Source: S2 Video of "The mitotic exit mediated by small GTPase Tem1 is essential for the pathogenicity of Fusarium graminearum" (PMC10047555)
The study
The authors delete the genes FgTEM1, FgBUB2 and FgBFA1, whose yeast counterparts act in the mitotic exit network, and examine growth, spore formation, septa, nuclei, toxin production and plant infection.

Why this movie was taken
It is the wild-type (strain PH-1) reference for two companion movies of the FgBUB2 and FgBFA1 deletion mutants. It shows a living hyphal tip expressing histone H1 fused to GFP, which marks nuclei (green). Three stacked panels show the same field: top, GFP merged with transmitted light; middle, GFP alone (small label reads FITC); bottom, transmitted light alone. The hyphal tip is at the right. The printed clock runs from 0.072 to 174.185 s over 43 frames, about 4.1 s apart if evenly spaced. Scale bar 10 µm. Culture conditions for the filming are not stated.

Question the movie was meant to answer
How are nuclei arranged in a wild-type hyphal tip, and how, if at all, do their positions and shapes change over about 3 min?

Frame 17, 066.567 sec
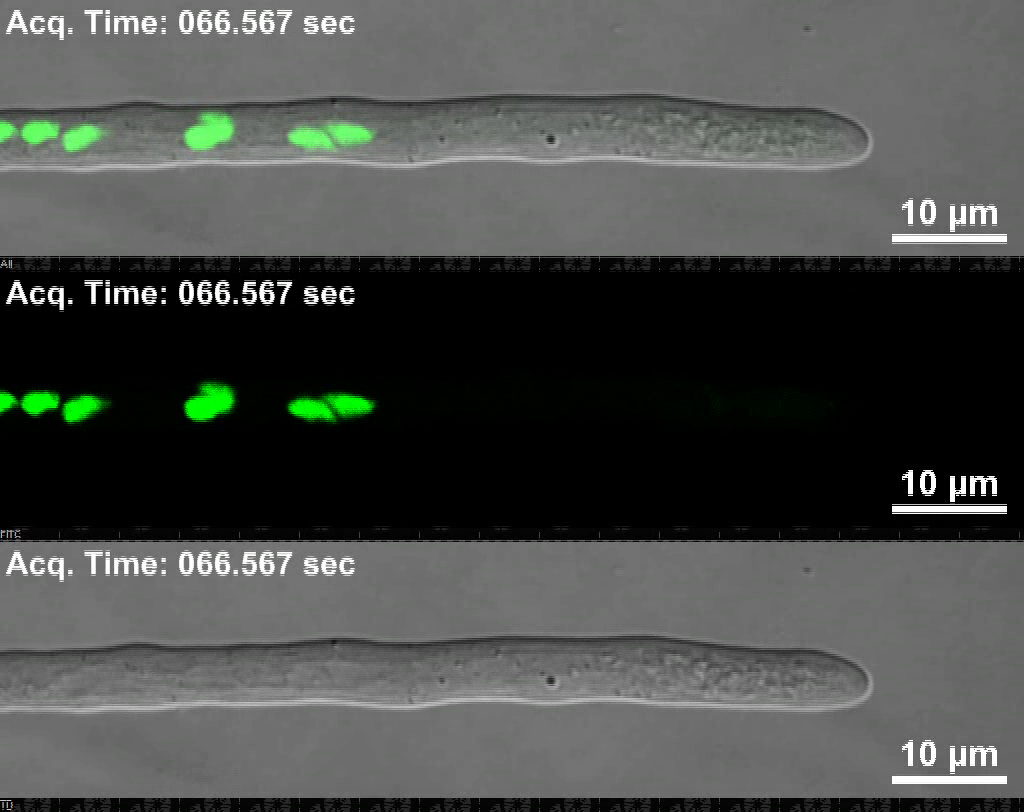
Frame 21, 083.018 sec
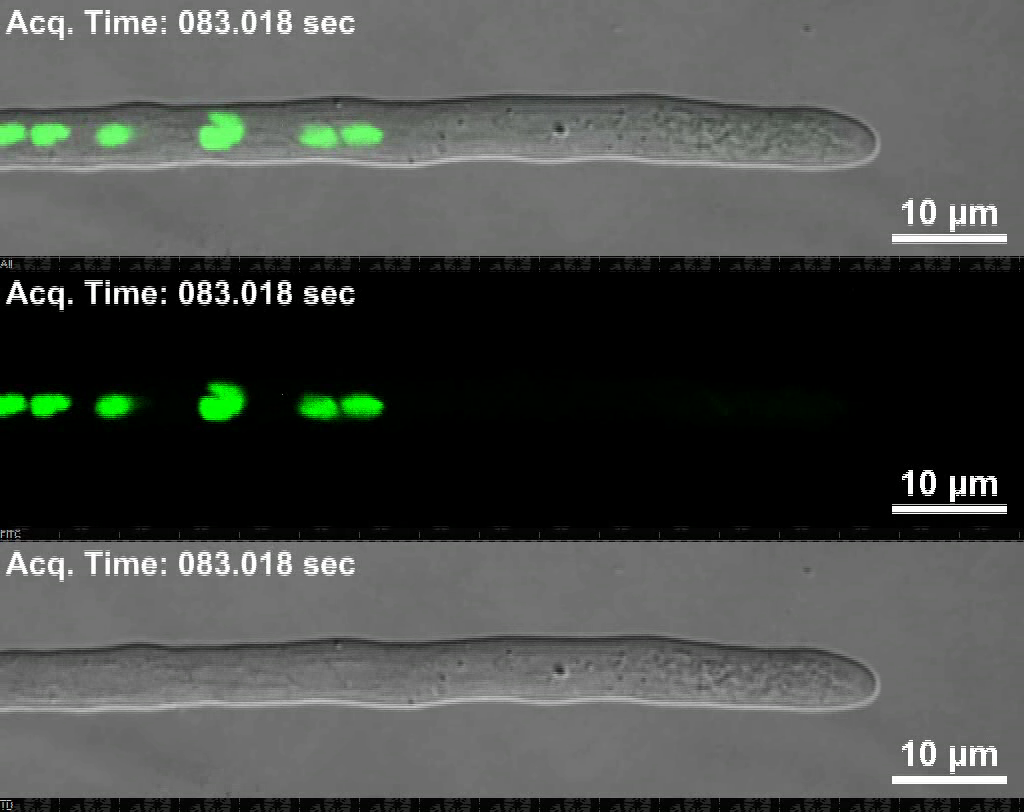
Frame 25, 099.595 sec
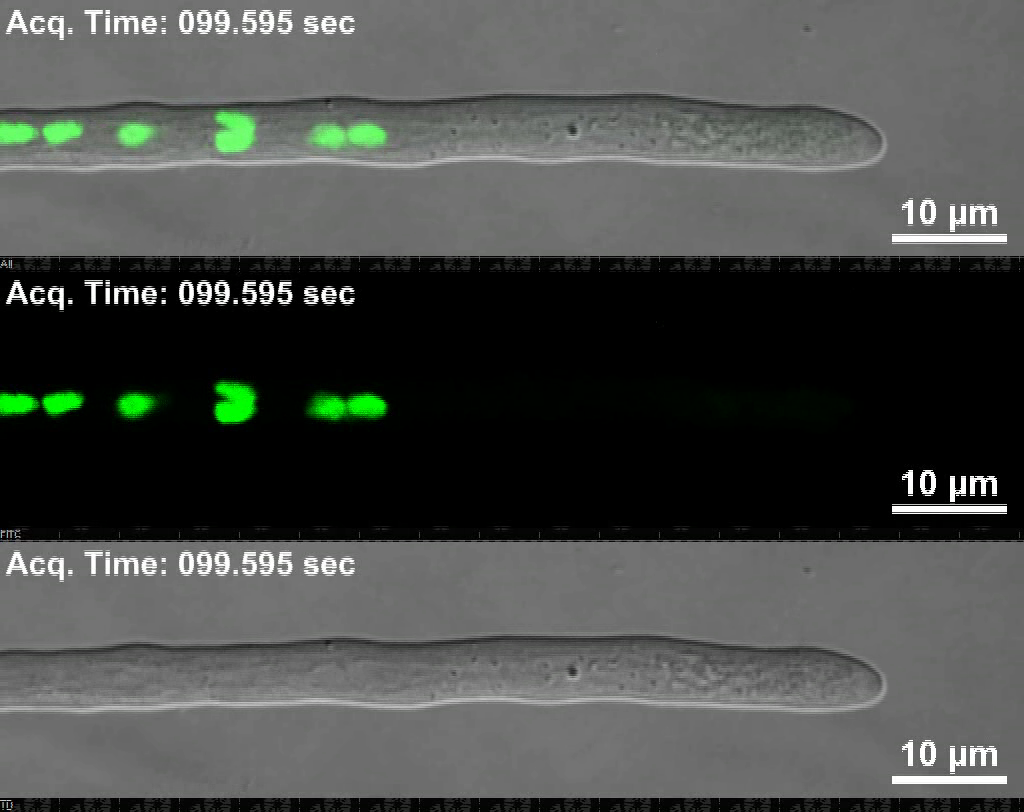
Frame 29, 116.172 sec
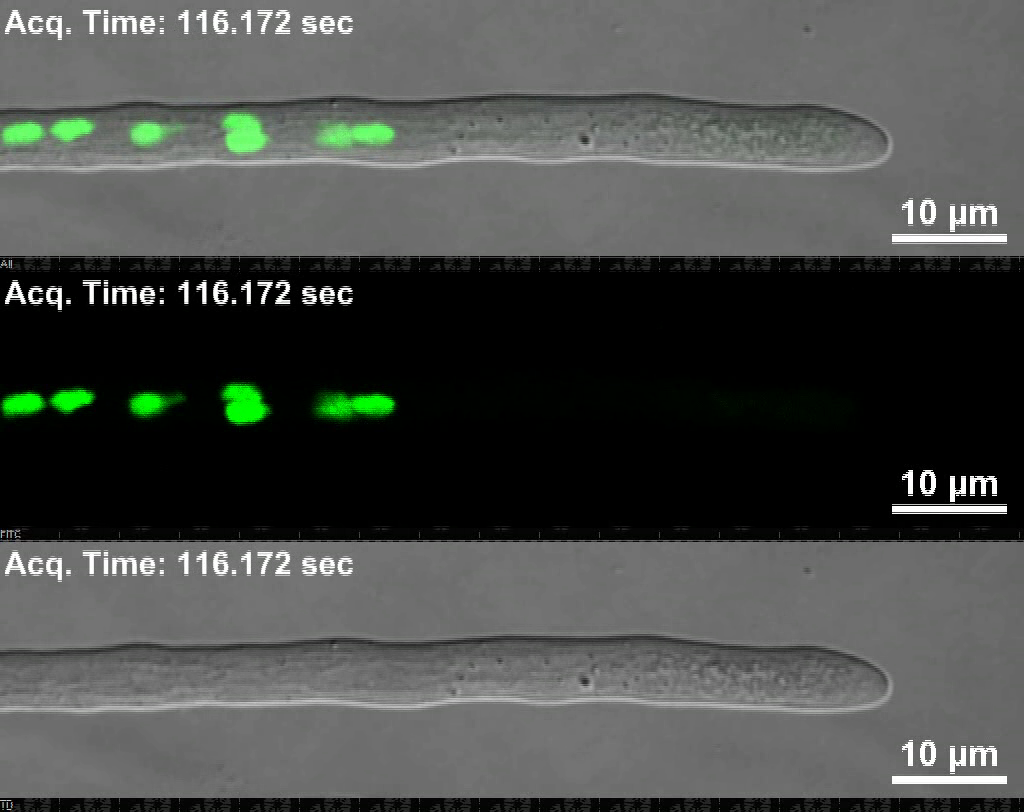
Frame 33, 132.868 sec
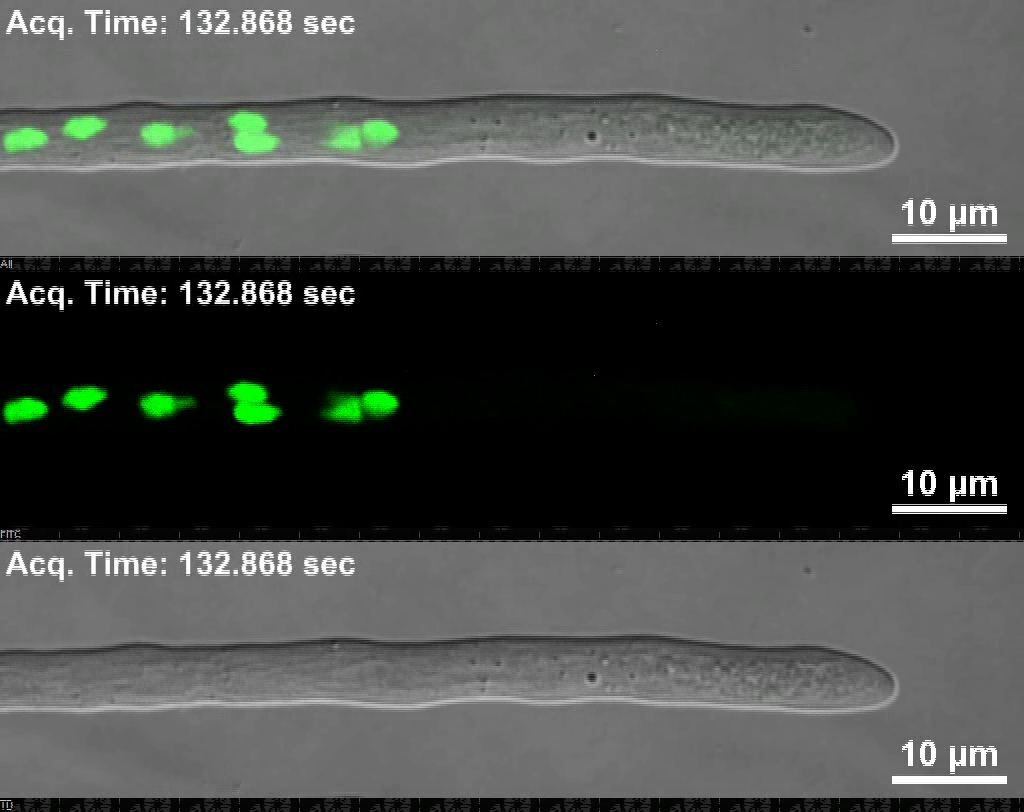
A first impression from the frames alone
Interphase nuclei send a thin chromatin thread ahead of a rounded body, and the thread later retracts. Seen: two nuclei each form a short forward histone H1-GFP point that lengthens into a dim thread of about 2 µm while the body runs. The thread then shortens as the body catches up. All clear threads point toward the apex. The first thread is angled toward a side wall at about 104-108 s and then straightens. While threaded, the body is compact and rounded rather than drawn into a spindle or teardrop. Established: fungi lack nuclear lamins, nuclei can be pulled through the spindle pole body (SPB), and yeast centromeres cluster at the SPB in interphase. Inference: the load is carried by a narrow tether of chromatin and envelope at one point, probably the SPB, so the tether behaves like an elastic leash that extends, tows and is reeled in. Threads of H1-labelled chromatin in apparently non-mitotic nuclei could be mistaken for anaphase bridges or segregation defects in the mutants.

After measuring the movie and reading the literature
Two moving fungal nuclei extend thin chromatin threads
In one filmed tip of a wheat-infecting fungus, 2 of about 7 visible nuclei each put out a thin chromatin-labelled thread, about 2 µm long, towards the tip while the rest of the nucleus stayed compact; what pulls or pushes the thread was not tested.

First, what could not be tested: no marker for the spindle pole body, envelope or microtubules, no z-stack, no drug, and no second wild-type movie. The cause of what follows is therefore inferred. The one test of the proposed elastic leash that could be run went against it: thread length did not follow body speed (Spearman about 0, one nucleus).

What is seen: in one wild-type hypha, 2 of about 7 nuclei extend a narrow forward protrusion labelled by histone H1-GFP. In the nucleus behind the pairs a point appears at about 62 s, reaches about 1.9 µm at 116-129 s and is about 1 µm at 162 s. It tilts sideways at 104-112 s and straightens by 120 s. The lower nucleus of the middle pair carries a short point for about 40 s, then reaches 1.75 µm at 145 s. From the next frame it overlaps a dim nucleus, so its shortening is only likely. Bodies stay compact. Equally bright neighbours lack threads, frames are not repeated and drift is small.

Mitotic bridges are unlikely: the first thread touches nothing, the second ended with a dark gap before the next nucleus, and both arose on nuclei that lacked them. Depth change is harder to dismiss, because the first nucleus varies in brightness.

As the first thread formed, its tip was slightly faster than its body, as a pull at one point predicts. But it was longest when the nucleus had slowed. During shortening, tip and rear barely moved while the bright body front advanced and the body lengthened by 0.6 µm. This looks like chromatin spreading into the protrusion, not reeling in, though it is one nucleus and the body edge is brightness-sensitive. Cytoplasmic drag remains a serious rival.

Forward threads were found in 0 of 2 mutant movies, weak evidence because nuclei are crowded and the detector is insensitive. One ΔFgbub2 nucleus has a thin rearward thread, so the apical direction is not general. With one hypha per strain no strain difference is claimed.

The source paper, in the passages and figures seen, uses this movie for nuclear distribution; Fig 6D precedes the threads. The nearest work, on Phytophthora, shows microtubule-dependent stretching in the direction of travel with the centrosome leading; Neurospora and Podospora show pulled and stretched nuclei in sexual hyphae. The finding is a new case of a known kind. What may be new is the thin thread with a compact body in a vegetative hypha of this fungus. Such threads could be mistaken for segregation defects.

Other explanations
1. Late-mitotic bridge between sister nuclei (5%). For: nuclei lie in pairs; thread 2 meets the next nucleus from f37. Against: at f36 thread 2 ends with a dark gap (level 4) before that nucleus; thread 1 never touches another; both arise on nuclei that lacked them. Shown for 2 of 2.
2. Out-of-focus edge or overlapping nucleus (7%). For: single plane, nucleus 1 changes brightness, a dim nucleus lies ahead of thread 2. Against: narrow (0.5-0.7 µm), attached and moving with its nucleus, distinct at f29-f36. Not excluded without a z-stack.
3. Drag by streaming cytoplasm on a held nucleus (20%). For: gives a forward tail on a slow nucleus, as at f29-f36. Against: thread 1 began while its nucleus moved fastest. Flow was not measured.
4. Pushing from inside by nuclear filaments or microtubules (5%). Not separable from pulling here.
5. Saturation bloom, flare or compression (2%). Against: equally bright neighbours in the same frames lack threads.

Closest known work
Nearest: PMC6775453 (opened, passages), Phytophthora palmivora, an oomycete. Same: active nuclei stretch in hyphae wider than the nucleus, the stretched part points in the direction of migration, they round up within seconds, centrosome at the leading tip, fewer with benomyl. Differs: not a true fungus; nuclei stretch up to 30 µm; it says extreme constriction of fungal nuclei was due to narrow structures.
PMC8509652 (opened, passages), Neurospora crassa: pear-shaped nuclei while pulled, inch-worm stretching of male nuclei, front pulled and rear following by a spring effect. Differs: sexual hyphae, whole-nucleus stretching, much larger and faster.
PMC13556228 (opened, passages), Podospora anserina: male nuclei stretch to 71 µm on microtubules; vegetative nuclei described as compact.
PMC6115875 (not opened, abstract): Magnaporthe mitotic nuclei deform in pegs.
Freitag et al. 2004 on Neurospora nuclei (reference) was not available and may show similar vegetative shapes.
Left as new, at most: a thin thread with a compact body on 2 nuclei in a vegetative F. graminearum hypha.

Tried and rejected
Leash model: length versus body speed gave no correlation. Internuclear bridge: rejected by the dark gap at f36. 'Always towards the apex': contradicted by 1 rearward thread in S3. Protrusion detector: 7 frame-hits in front, on the 2 known threads (4 and 3), and 4 rear hits in the main movie, all cut off at the left image edge; 0 front hits in S3 and S4. It missed most thread frames in the main movie and the S3 rear thread, so its mutant zeros are weak. Discarded: a check lengths at f13, f14, f16 (4.3-4.7 µm, front detection failed) and a check lengths for nucleus 2 from f37 (ran into the next nucleus). Crops in checks missed the nuclei. Apex position is a rough brightest-column estimate.

